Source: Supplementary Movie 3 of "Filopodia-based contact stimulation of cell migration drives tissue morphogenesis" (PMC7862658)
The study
The authors remove developing testes from Drosophila pupae 33 h after puparium formation, keep them alive in organ culture, and film the nascent myotubes (young muscle cells, small syncytia) that move as a sheet over the testis surface beneath a layer of pigment cells. They use genetic, drug and laser perturbations to ask how these cells move together.

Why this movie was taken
It is part of the basic description of unperturbed myotubes, a close-up of cells at the front edge of the migrating sheet. LifeAct-EGFP (shown in white) binds filamentous actin, so brighter areas have more labelled actin. The Gal4 driver is not stated for this movie. Single panel, spinning disc microscopy; close-ups were taken with a 63x objective as z-stacks every 2 min. The printed clock runs from 0 to 60 min over 31 frames. The scale bar has no printed length; the matching figure panel gives 10 µm, but it is not certain that this applies to the movie.

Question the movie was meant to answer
What kinds of actin-rich protrusions, if any, do myotubes at the front edge make, where, and how do they and the cells change over time?

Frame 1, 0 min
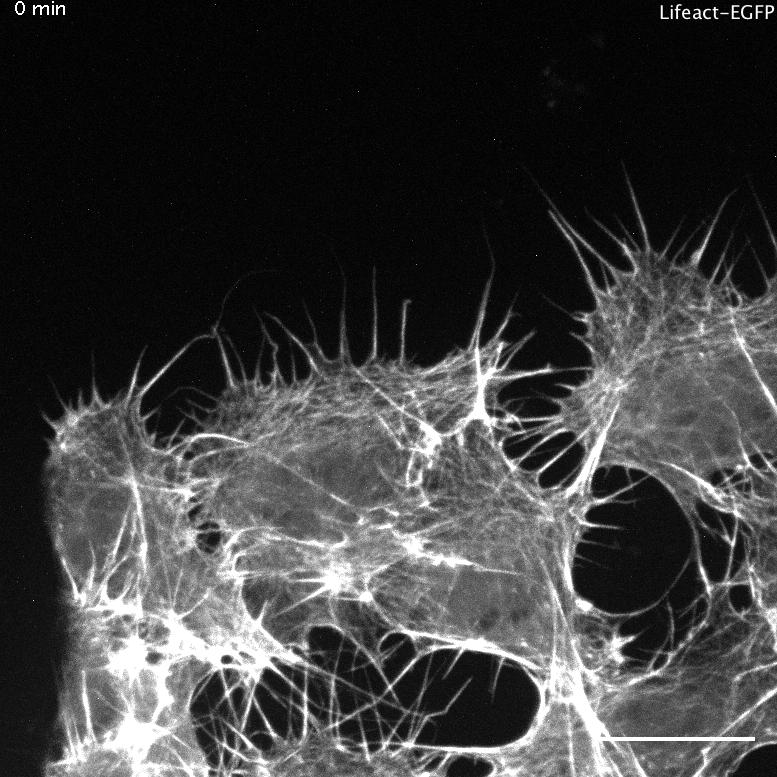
Nascent myotubes are small syncytia that crawl as a cohesive sheet over the developing testis, beneath the pigment cells, and later form its muscle coat. In crawling cells generally, Arp2/3-branched actin builds broad lamellipodia, formins and Ena/VASP extend parallel bundles into filopodia, and myosin II pulls on cables and cortex while adhesions to substrate and neighbours carry the load. LifeAct reports only where filamentous actin lies, so the movie can ask which protrusions front-row myotubes build, whether free and cell-facing edges differ, and how long each structure lasts.

At the start, the front cells are already polarised toward open substrate: their free edge bristles with thin, mostly straight, filopodia-like bundles, some forked or bent, rooted in a dense actin meshwork, with no broad, smooth lamellipodium ahead of them. The cells also send protrusions toward each other. A jagged, actin-rich seam probably marks where a left-hand and a central front cell meet, and fine bundles span the cleft between the central cell and its outer neighbour. Behind the first pair, many bundles crisscross one end of a rear gap, while its other end is smooth. The gap behind the cleft is larger, rounded and partly bordered by a smooth, concave actin cable, a shape that suggests tension, although a single frame cannot show contraction. Thus free-edge, cell–cell and gap-edge actin already look different; whether the bundles grow, retract or pull remains open.

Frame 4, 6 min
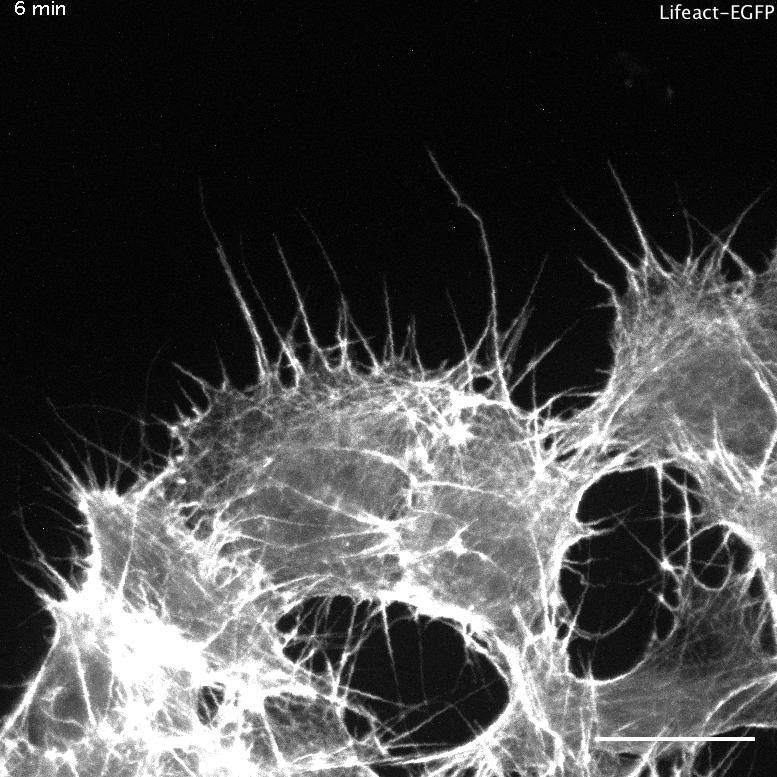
The front cells are remodelling their protrusions and contacts within minutes; because the frames are aligned to the cells, advance of the whole sheet cannot be read. At the corner of the central front cell, one filopodium lengthens steadily for about 4 min, then stays long and kinked; several others along the same edge also elongate, consistent with actin assembly at their tips. The body edge behind them hardly shifts against its neighbours, so a filopodium can grow without its cell edge following on this timescale.

Cell–cell edges change more. The cleft once spanned by separate bundles fills with dense actin as the central cell and its outer neighbour come together, perhaps by protrusions maturing into adhesions. The seam between the left-hand cell and the flank cell beyond it keeps its interdigitating fingers while a small hole in it disappears.

The flank cell's front withdraws and its free side turns concave, suggesting contraction. Actin fills the crisscrossed end of the rear gap, while its smooth end deepens by 6 min. The rounded gap behind the cleft gains bridging bundles but keeps about its starting size, so neither a smooth border nor new bridges close a gap within these minutes. Intense LifeAct behind the withdrawing cell may partly reflect overlapping cells in the z-stack.

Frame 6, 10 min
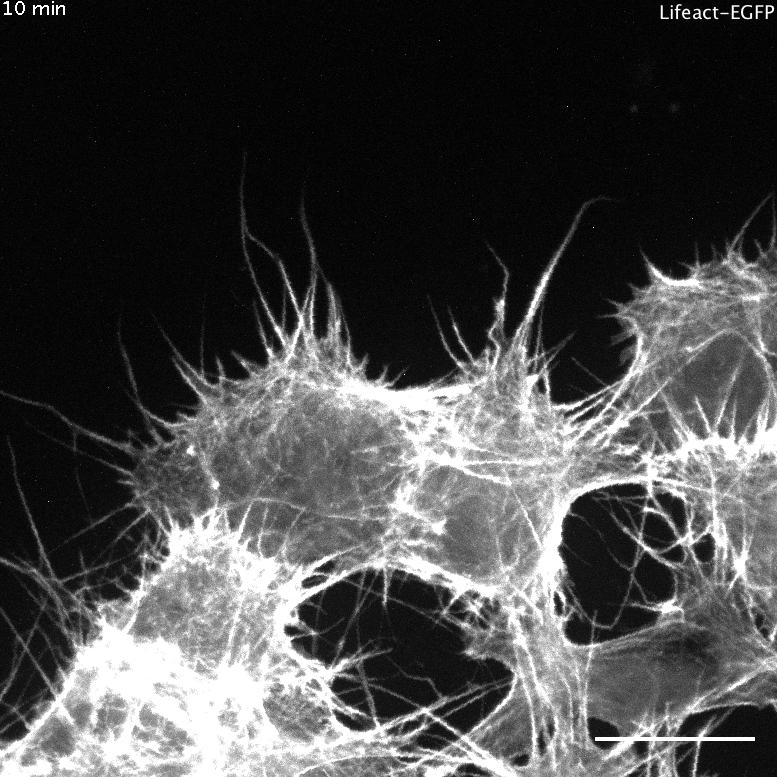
The front cells are turning over filopodia and exchanging places in the front row. The long kinked filopodium shortens by 8 min and is a crumpled remnant by 10 min, while a neighbour beside it lengthens into a thick, curved bundle. Its tip probably failed to anchor, so depolymerisation and rearward pull won over assembly. The free-edge filopodia also gather into two tufts, one on the left-hand and one on the central cell, leaving a smooth, concave actin cable between them. Below this cable runs the dense, jagged seam, which fits two cells joined under tension.

The flank cell withdraws in steps, rounding by 8 min, and by 10 min it lies largely behind the left-hand cell, which spreads a filopodial lobe into the vacated space. A front-row position is therefore not fixed. Long fibres beside it could be retraction fibres or new filopodia. Cells behind push brighter finger-like bundles against cells ahead, so cell–cell edges remain protrusive.

The cleft's dense actin resolves into parallel bundles, so that contact had not simply matured. The rounded gap behind it now shrinks by more than a third, despite its smooth border. The rear gap stays open, although a ragged protrusion enters it.

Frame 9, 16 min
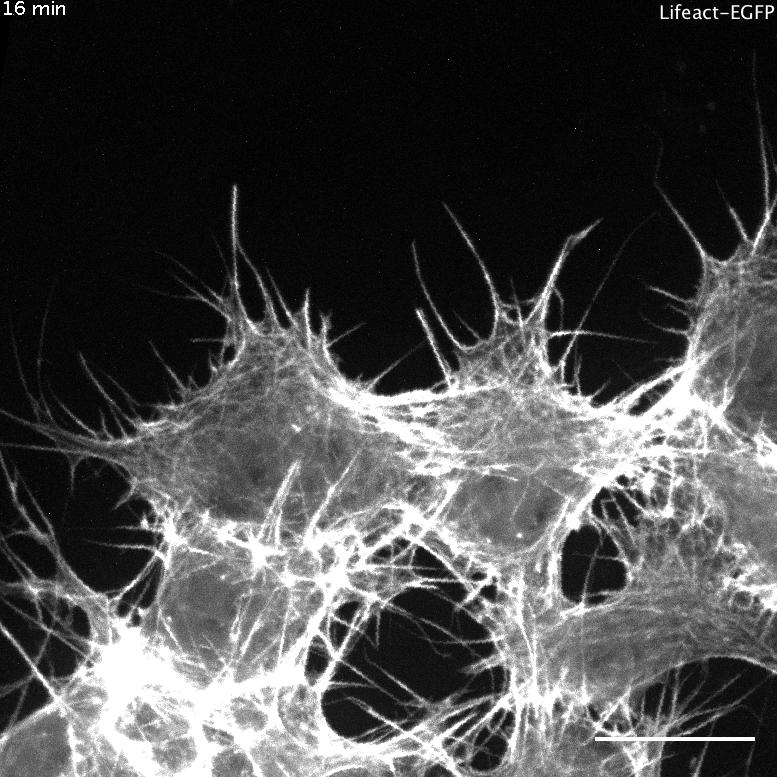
The front-row myotubes knit together at cell-facing edges while free-edge protrusions keep turning over. The gap behind the cleft closes piecewise: a bundle divides it at 14 min, and by 16 min fine actin bundles fill its forward part, leaving a small opening about a fifth of its area at the start. This looks more like bridging by protrusions than a uniform purse-string. The rear gap, which began slightly smaller, stays open and changes little in size, with a stout bundle persisting across one corner since 12 min.

The jagged seam now resolves into parallel bundles crossing between the left-hand and central cells, strengthening the two-cell reading. Bundles from the central cell toward its outer neighbour across the cleft gather into an arched cable as that neighbour's flank withdraws, mostly by 14 min, consistent with shared tension.

At the free edge, one long filopodium collapses between 12 and 14 min, but the thick curved one persists. A long filopodium reappears by 12 min where I described a crumpled remnant, so that collapse did not end protrusion there. Actin meshwork advances around the central tuft's base, a small local gain probably driven by branched assembly.

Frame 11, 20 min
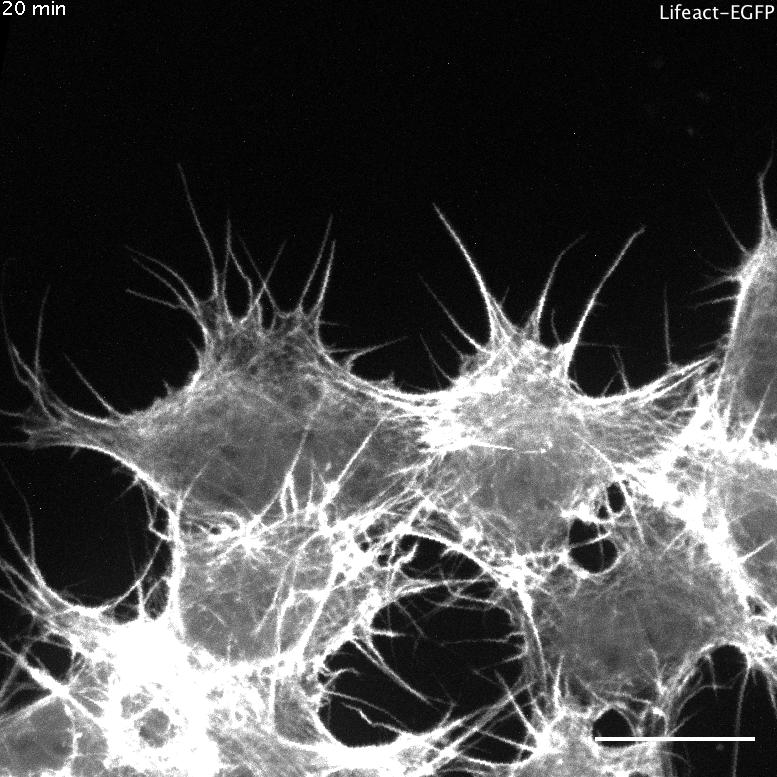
The front myotubes make small, uneven gains while contacts among them are rebuilt. The left-hand front cell broadens its tuft into a lobe of fine actin meshwork, probably branched assembly spreading between filopodial bases. Its brightest filopodium shortens as a neighbour lengthens. In the central cell, the thick curved bundle thins by 20 min while a faint neighbour thickens, so even stout filopodia are temporary.

The outer neighbour across the cleft withdraws again, leaving an arched actin cable to the central cell with fine bundles behind it, consistent with a contact under load that still holds.

The last opening of the gap behind the cleft shrinks mainly by 18 min, then is subdivided by bundles as meshwork from the cell behind fills in around it. The rear gap behaves differently: meshwork fills the corner beside its stout bundle, but the opposite border retreats, and bundles crossing it at 18 min are mostly free-ended or bent by 20 min, probably failed bridges. On the left-hand cell's outer flank, another gap loses crossing bundles and gains smooth concave borders, suggesting tension.

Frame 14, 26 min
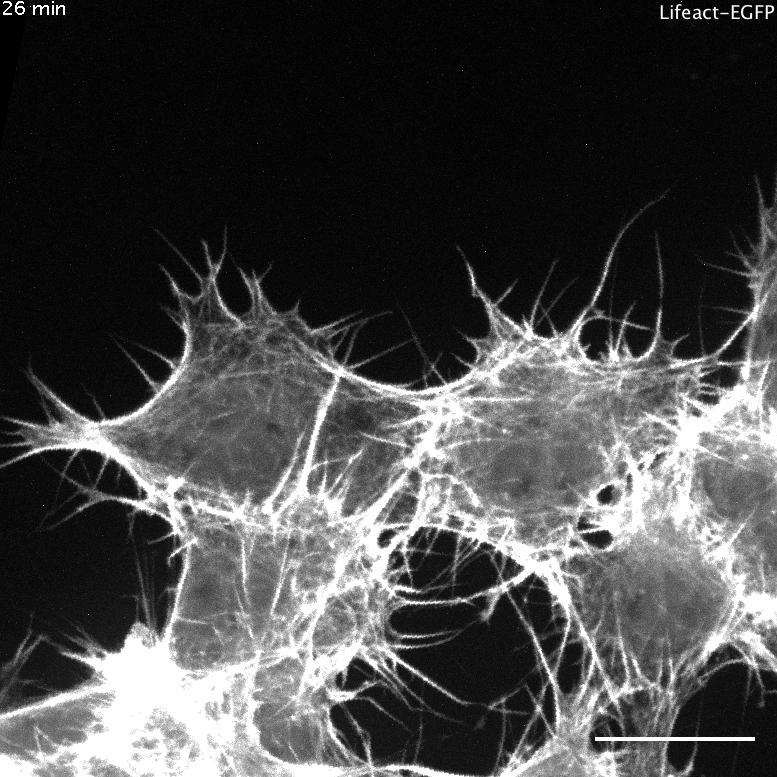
The central front cell now gains ground mainly by filling in its concave flank, while its long filopodia stay transient. The arched cable toward the outer neighbour gives way by 24 min to a flatter, more advanced edge carrying short filopodia, probably branched assembly spreading between bundle bases. The left-hand cell's filopodia shorten mostly by 24 min, yet its lobe holds, so filopodial loss need not cause retreat.

Cells behind keep protruding at contacts: a finger-like bundle over or under the left-hand cell thickens and nearly reaches its free-edge cable. The remnant of the gap behind the cleft, now lying between the central cell and its follower, narrows to a slit, gains parallel bridges at 24 min and splits into two small holes, again suggesting stepwise bridging.

The rear gap, once the smaller of the two, instead becomes the large gap. It widens sharply by 22 min as its rear border recedes out of view, and bundles crossing its forward part by 26 min do not stop it. At the outer-flank gap, the rearward arm breaks up and withdraws, leaving thin strands, possibly retraction fibres, so its smooth border was not a sign of closure.

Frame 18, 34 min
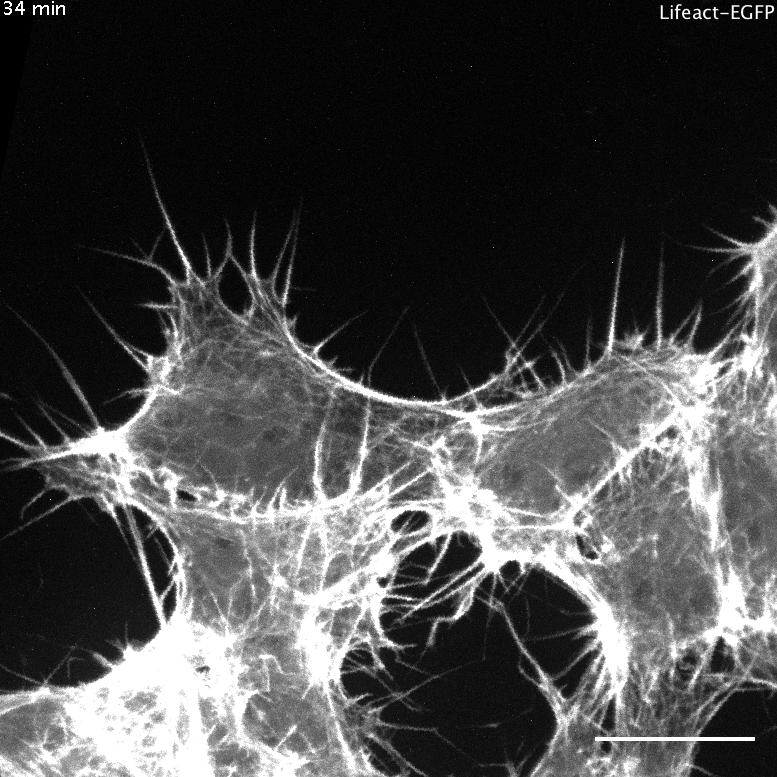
The central front cell and the cell behind it rebuild their ragged contact into a clean junction. By 28 min the two holes merge into a strand-crossed slit; by 30 min dense actin lines most of the seam, and by 34 min it is thin and nearly straight, with one small hole at its rear end. The follower's fine meshwork now reaches the junction, so spreading probably closed the slit while actomyosin tension straightened it.

The central cell narrows. Mainly after 30 min, its edge facing the left-hand cell withdraws beneath a long concave cable, leaving fine fibres ahead, so part of its recent advance is reversed. The left-hand cell keeps its lobe and grows a long filopodium by 34 min.

The large gap widens sideways against an actin-rich border, though bridging isolates a small opening at its front corner. Strands across the outer-flank gap thicken after 30 min, favouring reinforced bridges over the retraction fibres I suggested.

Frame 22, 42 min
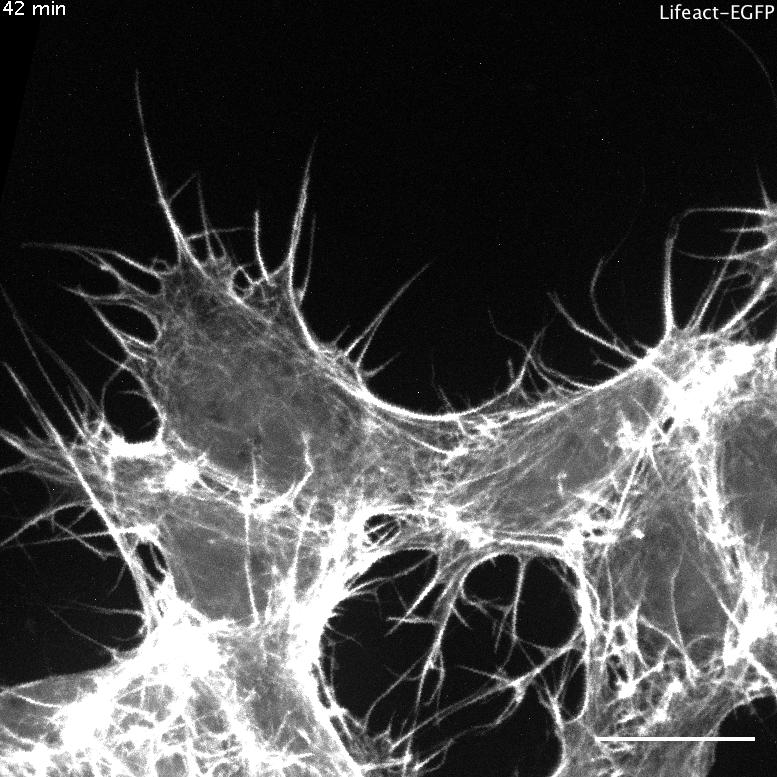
The front myotubes reorganise contacts and tension while the left-hand cell's lobe pulls ahead of its linked edge. The clean junction between the central cell and its follower breaks into irregular bundles and foci by 36–38 min, so its straightening was temporary rather than maturation, although the small hole at its rear end closes by 42 min. Fine oblique fibres then align across the central cell, probably under actomyosin tension, while the cable spanning both front cells stays smooth and recedes slightly.

At the large gap, the left-hand border loses its fingers and becomes smooth and actin-dense from 38 min, yet it retreats and the gap persists. Rearward bundles from the central cell lengthen and branch, and new crossing bundles replace an older bridge. The outer-flank slit narrows behind its thick strands, consistent with useful bridging there.

The left-hand cell's lobe now stands about a third farther ahead of the linking cable than at 34 min, mostly because its tip advances and partly because the cable recedes; its filopodia reach well beyond it. Long filopodia from the central cell and outer neighbour meet or overlap, perhaps an exploratory contact.

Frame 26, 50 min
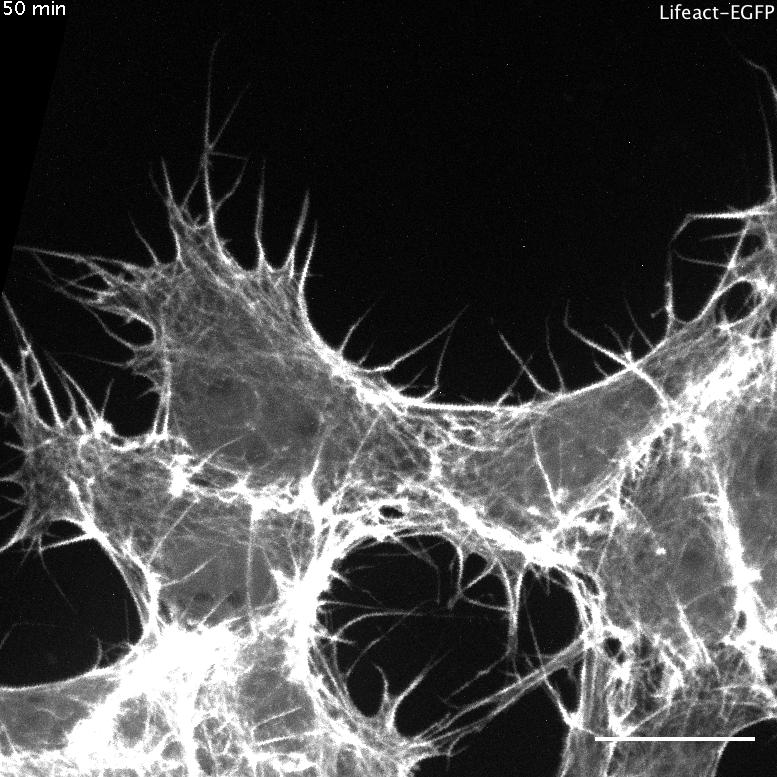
The front myotubes consolidate some neighbour contacts while others fail, with only small gains at the free edge. Toward the outer neighbour, the kinked filopodial contact persists but thins, and actin meshwork fills in behind it, enclosing a rounded hole by 48–50 min. This supports contact-making by filopodia followed by spreading, probably Arp2/3-driven. On the left-hand cell's outer flank, the slit closes and meshwork replaces much of the strand array, strengthening the bridging reading.

At the large gap, the central cell's branched rearward protrusion persists at 44 min, collapses into an intense stub at 46 and remains short. The opposite border sprouts long filopodia, so its smooth, actin-dense state was temporary. Bundles across the gap's rear corner straighten, consistent with load, yet the gap stays open.

The central cell loses most oblique fibres by 50 min, and its follower junction straightens again. The left-hand cell's longest filopodium shortens while a branched neighbour extends, and its lobe advances slightly.

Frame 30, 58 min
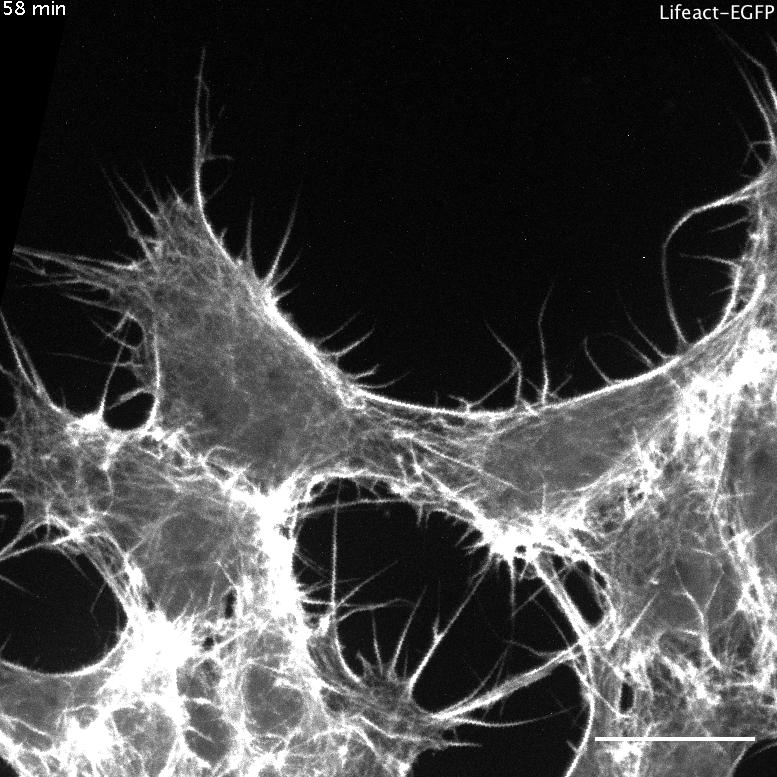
The front myotubes are probably redistributing load around the large gap while the linked free edge ahead of it barely moves. The gap widens forward, mainly after 52 min, so the actin-rich neck joining the two front cells thins; by 58 min its rear border has receded past a strand left spanning the gap. Meanwhile the central cell's rear border gathers into an intense focus from which a thick, straight bundle runs rearward, probably a tensed bridge now separated from the neighbouring border by a slit. From the opposite side, a cell behind extends a meshwork lobe with fanning filopodia, one nearly reaching that focus: renewed bridging, but not closure.

The straightened follower junction loosens again, showing holes from 52 min and then ragged bundles. The left-hand cell's lobe narrows rather than retreats: its tip pushes farther ahead, mostly by 52 min, while its inner flank withdraws from 54 min behind a smoother cable, and its longest filopodium persists. Toward the outer neighbour, the kinked filopodial link relaxes into a smooth arc, so it probably carries little tension, and the rounded hole behind it is no longer visible.

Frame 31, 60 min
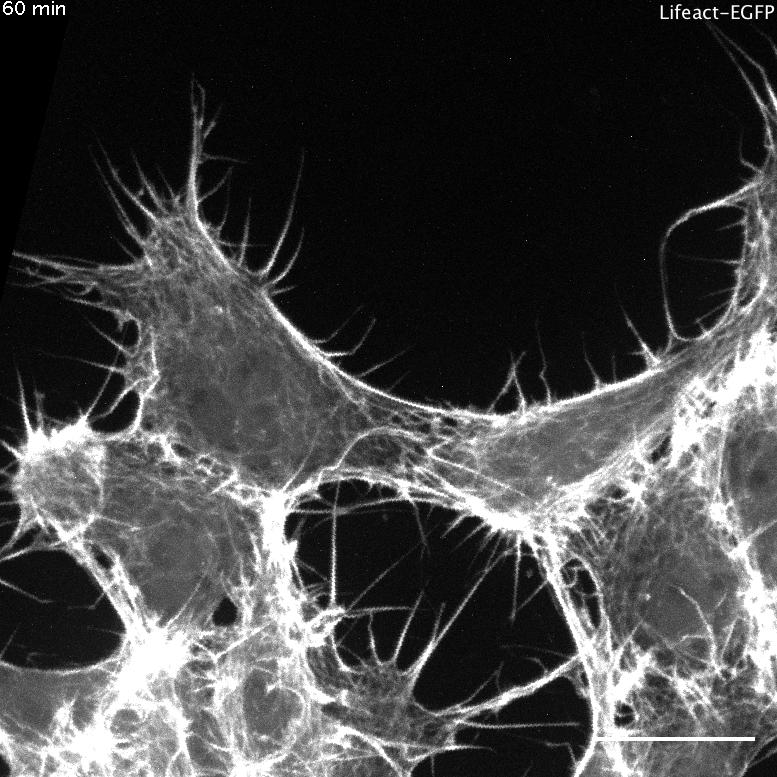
A follower at the left-hand cell's outer flank contracts abruptly, showing that these myotubes can withdraw a spread lobe within one 2-min interval. Its meshwork, loosely spread at 58 min, is now a compact, rounded dome with a dense actin front and short filopodia, bounded by a sharp arc against its neighbour. Myosin-driven cortical contraction after adhesion loss is the likely cause; part of the LifeAct gain may be thickening or overlap in the z-stack rather than new assembly.

Beside it, strands still link the follower to the left-hand cell, whose flank meshwork fills part of the space between them, so contact survives the withdrawal.

At the large gap, the central cell's intense focus disperses, but its thick rearward bundle persists and the slit beside it narrows with crossing strands, so that separation was partly reversible. The gap remains open. At the free edge, the left-hand cell's longest filopodium shortens as a neighbour lengthens, again without clear advance.

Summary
Front-row nascent myotubes explore with filopodia, spread actin meshwork between their bases, and stay linked by contacts they keep rebuilding. At 0 min, bundles project into open space and across cell–cell clefts. Individual filopodia grow, kink and shorten within minutes, often without moving the cell body. Front-row places are not fixed: by 10 min a flank cell has withdrawn and lies largely behind the left-hand cell. Two gaps of similar starting size take opposite courses. The gap behind the cleft keeps its size until 6 min, falls to about a fifth by 16 min, and is bridged and filled until its last hole closes by 42 min. The rear gap, slightly smaller at first, persists and roughly doubles by 28 min despite repeated bridging, as its borders recede and bridges fail. The central cell fills in its flank by 26 min, then loses ground; by 50 min its free edge forms a long concave cable continuous with the left-hand cell's. The left-hand cell's lobe holds until about 30 min, then more than doubles its projection ahead of this cable by 60 min. Advance is therefore uneven: lobes extend while linked edges lag. The frames are aligned to the cells, so only these relative movements, not the sheet's own speed, can be read. Probably branched actin fills in, bundles probe, and myosin tension reshapes edges; LifeAct shows none of these activities directly.

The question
The movie answers this partly. Front myotubes make many thin, sometimes forked filopodia-like bundles at free edges and between cells (0, 16, 50 min), with no broad, smooth lamellipodium ahead of them. Meshwork spreads between bundle bases, so some branched actin may contribute. Free-edge filopodia concentrate on lobes and become short and sparse along concave cables (50, 60 min). Cell-facing bundles cross clefts, form contacts and sometimes precede closure (16, 26 min). Most structures change within minutes, while cell shape changes over tens of minutes. Overlapping cells obscure ownership, and LifeAct cannot show adhesion, force or which assembly factors act. One movie cannot establish that filopodia drive advance.

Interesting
First, the free-edge cable runs smoothly across two front cells (50, 60 min). It could share tension and hold back the neck while lobes advance. Its continuity is clear, its tension only likely. Myosin II and N-cadherin are both needed for a complete testis muscle sheath (PMC5769643). Cut the cable with a laser, measure recoil, and image myosin II and cadherin.

Second, starting size does not explain which gap closes, because the one that closed began slightly larger. The balance between bridging with infilling and border retreat may decide instead. I am confident of the two courses, but two gaps prove no rule. In the study's movie with the Arp2/3 inhibitor CK666, gaps grow from about a tenth to over a quarter of the sheet in 7 h; two untreated sheets did not show this growth, one nearly closing and one ending near its starting level. This fits a role for branched actin in infilling, although the sheets were not matched. Track many gaps, and cut bridges or borders separately.

Third, a follower at the left-hand cell's outer flank compacts its spread lobe between 58 and 60 min while strands still link it to that cell. This could be a contractile pulse after adhesion loss. The shape change is clear, the cause uncertain, and the movie ends before showing whether it re-spreads. Image myosin, Rho activity, an adhesion marker and membrane together, faster and in three dimensions.

